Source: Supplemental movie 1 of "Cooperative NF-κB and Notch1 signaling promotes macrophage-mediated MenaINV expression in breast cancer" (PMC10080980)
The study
The authors ask how contact with macrophages changes expression of MenaINV, an isoform of the actin regulator Mena, in breast cancer cells, and test the roles of NF-κB and Notch1 signalling. In culture they use TNFα to activate NF-κB and Jagged1 to activate Notch1.

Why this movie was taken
It is the control (vehicle) condition in a set of four, the others being TNFα, Jagged1, and both. The cells are human MDA-MB-231 breast cancer cells stably expressing GFP-p65 (green), an NF-κB activity reporter: p65 is held in the cytosol when the pathway is inactive and moves into the nucleus when it is active. Cells were serum-starved overnight and imaged live at 37 °C by epifluorescence with a 40× objective. Single panel, one representative cell. The paper gives about one image every 2.5 min for 240 min; the file has 64 frames, fewer than that implies, so the exact time per frame is unsure. No clock or scale bar is visible in the first and last frames.

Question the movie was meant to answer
Where is GFP-p65 in the cell under control conditions, and does its distribution change over time?

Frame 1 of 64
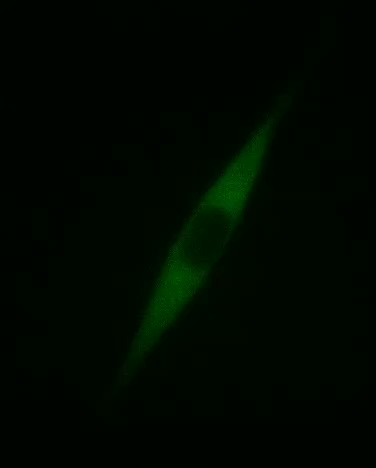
This MDA-MB-231 breast cancer cell begins with NF-κB largely inactive: GFP-p65 fills the cytoplasm on both sides of the nucleus and is nearly absent from the oval nucleus itself. From other work, resting p65, usually paired with p50, is held by IκB proteins, which mask its nuclear localisation signal. IκBα complexes also shuttle, but export outpaces import, so a signal-poor nucleus reflects a balance rather than a locked door. TNFα would activate the IKK complex, which marks IκBα for destruction; freed p65 typically enters the nucleus within tens of minutes and switches on target genes, including IκBα, which pulls it back out.

This cell gets only vehicle after overnight serum starvation, so the movie tests whether p65 stays cytosolic without added TNFα or Jagged1. That matters because MDA-MB-231 cells are known for some constitutive NF-κB activity, and overexpressed p65 could exceed the available IκB. Neither produces obvious nuclear accumulation here; the faint signal over the nucleus could be a little nuclear p65 or, in epifluorescence, cytoplasm above and below it.

The cell is a spindle with two tapering ends, the elongated mesenchymal form typical of this line. GFP-p65 looks diffuse, as expected of a soluble protein, and fades toward the tips, probably because the cell thins there.

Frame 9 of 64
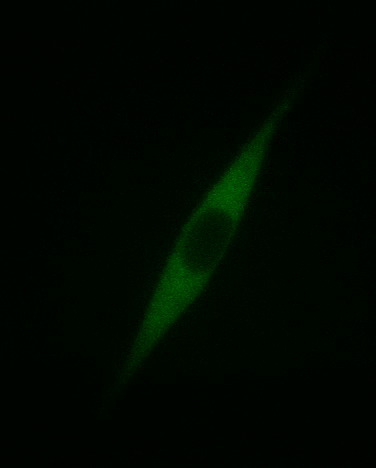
NF-κB stays at rest in this cell: GFP-p65 remains in the cytoplasm at both ends, and the nucleus shows no gain in signal. About 20 to 30 minutes have probably passed, given the uncertain frame interval. TNFα typically drives p65 into the nucleus on that timescale, so neither the vehicle nor the imaging light has triggered a comparable response so far. The steady distribution fits IκB continuing to retain p65, with export matching or beating any leak inward. It cannot show whether individual molecules are shuttling, because balanced traffic would look the same.

The nuclear border looks crisper, and thin strips of cytoplasm show along its flanks, but this comes with an overall sharpening of the image and is not evidence that p65 has moved. The cell keeps its spindle shape and hardly shifts. One thin process can be followed farther from the nucleus, which could be slight extension or simply better visibility of a faint tip.

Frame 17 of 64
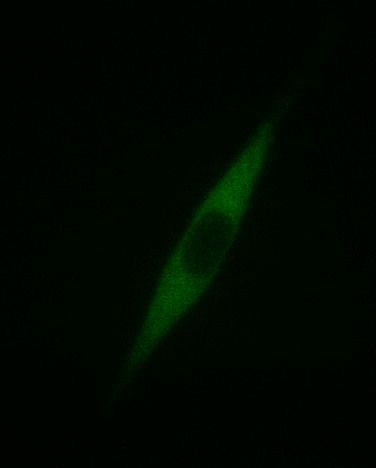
NF-κB stays off in this control cell: GFP-p65 still fills the cytoplasm on both sides of the nucleus, and the nucleus remains a signal-poor oval at every point in the interval, at about a quarter of the brightness of the flanking cytoplasm. By now about 40 to 60 minutes have probably passed. In other cells the first TNFα-driven nuclear peak usually comes within this time, so the cell has shown no such pulse, and any constitutive NF-κB activity is too weak to shift the bulk of the reporter. That fits IκB remaining in step with p65. The brightest cytoplasm dims slightly while the reporter summed over the cell stays the same, so the cytoplasm has probably spread or thinned locally; neither bleaching nor relocation is needed.

The cell body changes little, apart from a flank ahead of the nucleus that briefly bows into a blunt angle around frames 13 to 15 and settles again. At the other end the thicker cytoplasm now narrows more abruptly into its faint process. The process itself can be followed a little farther out than before, so it has not shortened; slight extension remains possible, but its tip is close to background.

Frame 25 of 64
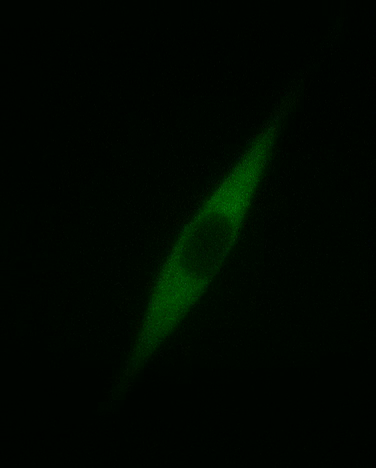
NF-κB remains at rest: the nucleus stays poor in GFP-p65 throughout, while the cytoplasm at both ends keeps the reporter. About 60 to 90 minutes have probably passed, so even a slow or delayed first nuclear pulse should have begun to show by now. IκB is probably still matching the p65 present. The cytoplasm holds its brightness, and the light over the nucleus rises only a little, from about 0.24 to 0.27 of that in the flanking cytoplasm. That is more easily explained by slightly thicker cytoplasm above and below the nucleus than by p65 entry, though a small leak cannot be excluded.

The cell remodels the end toward the long process. Where the cytoplasm narrowed abruptly, it becomes blunt and slightly hooked around frames 19 and 20, as if drawn back, then fills out again into a smooth taper. The narrowing in my last note was therefore temporary, not the start of lasting retraction. Over the same frames the nucleus and the leading cytoplasm shift toward the long process by roughly an eighth of the nuclear length, and most of that shift is undone by the end. Fluctuating actomyosin tension and adhesion could rock the body and move soluble cytoplasm this way, though neither is labelled and some stage drift could contribute. There is no net migration and no marked change in p65's nuclear-cytoplasmic balance.

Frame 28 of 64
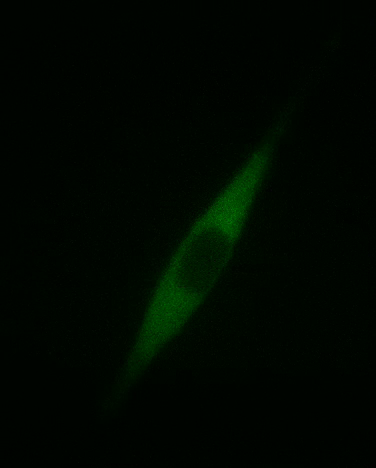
The whole cell now shifts along the spindle's long axis, away from the long process, while NF-κB stays off. The nucleus moves by roughly a quarter of its own length over three frames, probably 8 to 11 minutes, with the largest step at the end. The thick cytoplasm at the base of the long process comes forward at least as far, and the faint far tip of that process moves with it, so the distance from nucleus to tail tip hardly changes. The opposite tip advances only about half as much. These unequal movements argue against stage drift alone. The process therefore behaves as a trailing tail whose end has let go or is sliding, rather than as a fixed anchor. In other migrating cells, myosin II contraction under RhoA control pulls the rear in (PMC6863396); that could be at work here, though neither myosin nor adhesions are labelled. It is too early to call this sustained migration.

The nucleus remains poor in GFP-p65 as it moves, so repositioning and reshaping bring no visible bulk p65 entry.

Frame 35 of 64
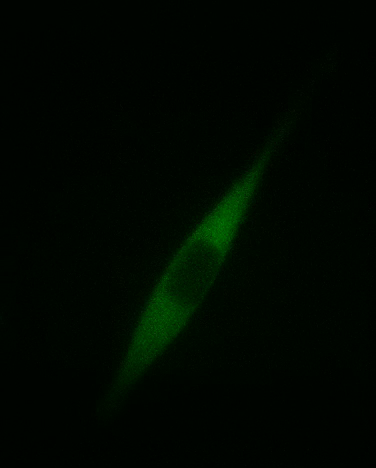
The cell keeps creeping away from the side of its long process, but more slowly, and NF-κB stays off. The nucleus moves another quarter or so of its length in small steps over seven frames, probably 18 to 27 minutes, whereas the last such shift took three. This makes directed movement more likely than a single twitch. The thick leading cytoplasm advances about as far as the nucleus, while the faint leading tip gains much less, so the body is filling an already extended front. Nucleus and cytoplasm are probably drawn toward adhesions near that tip, although neither force nor adhesion is labelled.

Behind the nucleus, the blunt shoulder of cytoplasm is drawn into a smoother, narrower taper leading into the process. The far tip of the process comes forward by about the same distance as the nucleus, so the rear is keeping pace and the tail is neither fixed nor stretching. With no fixed landmark in view, a share of this common movement could be stage drift.

The cytoplasm beside the nucleus on the tail side brightens by about a tenth while that ahead does not, probably because the cell is thicker there. The nucleus stays GFP-p65-poor, now roughly 85 to 130 minutes in, with no delayed pulse.

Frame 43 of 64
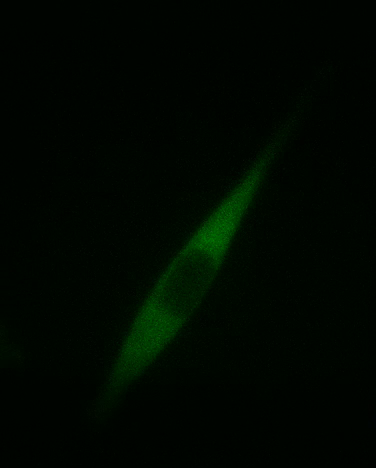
The cell's forward creep is running down, and NF-κB stays off. The nucleus moves only about a sixth of its length in eight frames, probably 20 to 30 minutes, and nearly all of that comes in the first half before it almost stops. The leading cytoplasm shifts with it, and the faint leading tip appears to gain a little ground early without clearly extending afterward. On the tail side the thick cytoplasm at the base of the process stays where it was, so the cytoplasm behind the nucleus becomes longer and more tapered. The far tip of the tail, however, still comes forward by about as much as the nucleus, so the tail as a whole is not being stretched. Cytoplasm may be flowing back into the tapering rear while the tip continues to slide or release. The slowing itself could reflect weaker contractility or firmer adhesion; neither is labelled.

The nucleus remains poor in GFP-p65 at roughly 105 to 160 minutes, whether moving or paused, so cytosolic retention does not depend on the cell's motile state. A faint signal at the field edge is probably a neighbouring cell, with no contact visible.

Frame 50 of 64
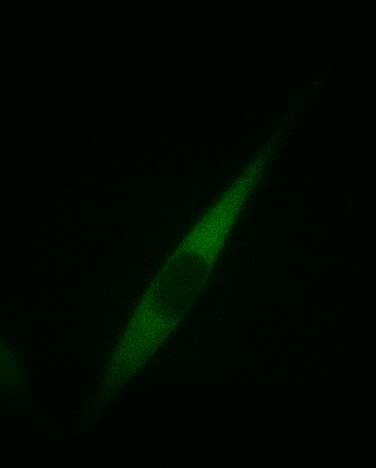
NF-κB stays off as the cell's front probes forward and a neighbour comes into range. The leading tip gains a little ground beyond the thick cytoplasm, while the nucleus hardly advances along the spindle. Body and tail shift sideways together by a small amount, which could be slight stage drift or the cell swinging on its attachments. The tail's far tip draws in a little farther although the nucleus has nearly paused, so the tail now begins to shorten rather than simply follow the body. That suggests its outer end is no longer firmly held, though adhesion is not labelled.

The neighbour, confirmed now by its growing signal at the field edge, moves in by more than that sideways shift. A very faint extension from it seems to run toward this cell's leading tip, but contact cannot be confirmed. Contact would matter, since Notch signalling needs touching cells, although nothing here reports Notch.

The nucleus remains poor in GFP-p65 at roughly 120 to 185 minutes, so the neighbour's approach brings no visible p65 entry. IκB retention probably still holds.

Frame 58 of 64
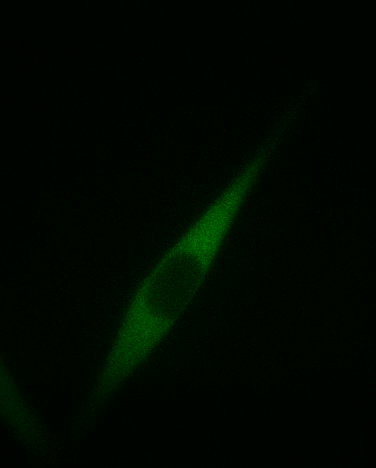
NF-κB stays off as the neighbour reaches toward this cell's leading tip. The neighbour's thicker cytoplasm pushes into what was only a faint extension, becoming a tapered wedge, probably as a protrusion fills or its body follows. The two faint tips nearly converge, and in frame 53 alone a dim continuous arc joins them; by frame 55 a gap is visible again. This could be a brief touch between the two processes or an overlap in the blurred image, and whether the membranes met cannot be resolved.

The nucleus moves slightly sideways, with little progress along the spindle. Late in the interval, the flank beside it on the neighbour's side bows outward into a blunt angle, with a wider rim of cytoplasm. This local broadening may reflect a new lateral adhesion or eased cortical tension; neither is labelled. The tail persists but its tip continues to draw in behind a nearly stationary nucleus, so the cell is shortening from the rear more than it is advancing.

Roughly 140 to 215 minutes in, the nucleus is still poor in GFP-p65. Close approach, and any contact, has therefore not produced bulk p65 entry so far, though weak signalling would be missed.

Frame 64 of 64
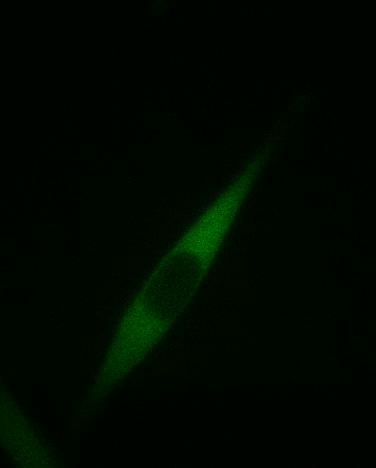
NF-κB stays off to the end of the recording: the nucleus remains poor in GFP-p65, at about a quarter of the brightness of the flanking cytoplasm, after roughly 160 to 240 minutes. Serum starvation, vehicle, imaging light, nuclear movement and an approaching neighbour have produced no visible p65 pulse, which fits continued IκB retention. One cell cannot exclude weak or balanced shuttling.

The bowed flank settles back within a few frames, leaving a thinner rim beside the nucleus, so last interval's broadening was temporary and a stable lateral adhesion is less likely. The nucleus and leading cytoplasm stay nearly in place while the far tip of the tail draws in again by about a seventh of a nuclear length. The rear is thus still retracting slowly with the body at rest, which makes gradual tail release more likely than a tail held under tension.

The neighbour's thicker body advances past the leading tip toward the field edge. In frames 59 and 60 this cell's faint tip seems to lie against the neighbour's flank, then a gap opens again. That may have been a second brief touch or only blurred overlap; lasting contact remains unsupported.

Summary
In resting cells, IκB proteins mask p65's nuclear localisation signal and favour its export, keeping p65 mostly cytosolic. An activating signal such as TNFα destroys IκBα and lets p65 enter the nucleus. This vehicle-treated cell shows no such switch: its nucleus stays at 0.22 to 0.30 of the brightness of the flanking cytoplasm from frame 1 to frame 64, about 160 minutes at the stated interval or 240 by the stated duration. IκB itself is not visible, so retention by it is an inference.

The cell still moves. It rocks slightly but makes no net progress until about frame 25 (60–90 minutes). Then the nucleus shifts along the spindle, fastest around frames 25–28, and slows by frame 43 (105–160 minutes). The faint tip of the long rear process moves forward with it from the start, so this is a whole cell creeping with its rear in tow, not a body pulling away from a fixed tail. After frame 43 the nucleus nearly stops while the tail tip keeps drawing in, and the rear shortens. Actomyosin contraction is the likely motor but is not labelled, and some of the common movement could be stage drift. From frame 43 a neighbour approaches and then passes; its process briefly appears joined to this cell's leading tip in frame 53, and its flank lies close in frames 59–60, but lasting contact is not shown.

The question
GFP-p65 is cytosolic under control conditions, and its distribution between nucleus and cytoplasm shows no nuclear pulse. The light over the nucleus drifts from about 0.24 of the cytoplasmic level early to 0.30 around frames 33–41 and back to 0.24 at the end, most likely from changing cytoplasmic thickness above and below it. The total reporter does not fade, so bleaching is not hiding a response. The study's companion TNFα movie shows what a response looks like: there the nuclear signal climbs from about 0.3 to 1.0 of the cytoplasmic level between its frames 4 and 7, and falls back to 0.3 by frame 70. The reporter can therefore report activation, and nothing close to that happens here.

The movie answers clearly for this cell, but only partly for the control condition: it is one representative cell. Epifluorescence adds cytoplasmic light over the nucleus, so low nuclear p65 or balanced shuttling would be missed.

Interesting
1. The nucleus travels about three quarters of its own length after frame 25, largely in one episode, and the tail tip travels slightly farther than that, continuing after the nucleus has paused. This looks like gradual rear retraction. The movement is fairly certain, the mechanism a guess; in other cells RhoA-driven contractility retracts the rear (PMC6863396). Imaging labelled myosin and paxillin on a field with fixed fiducial beads, with and without blebbistatin, would test it and remove the drift question.

2. Nuclear exclusion persists through movement and reshaping, so these do not visibly trigger NF-κB. I am confident for bulk p65, less so for weak entry. Confocal nuclear-to-cytoplasmic ratios with a nuclear marker would detect small changes. Leptomycin B, which blocks export and traps p65 in the nucleus of resting T cells (PMC1988826), would reveal hidden shuttling.

3. A neighbour's process seems to meet the leading tip for a single frame, then its thicker body passes by, without a visible p65 response. Brief contact might carry Notch signals without moving p65, or there may have been no contact. I am unsure which. Two overlapping cells in the companion Jagged1 movie also keep p65 out of their nuclei for most of the recording, so contact need not move it promptly. Membrane labels and a Notch reporter in sparse versus touching cells would separate these.

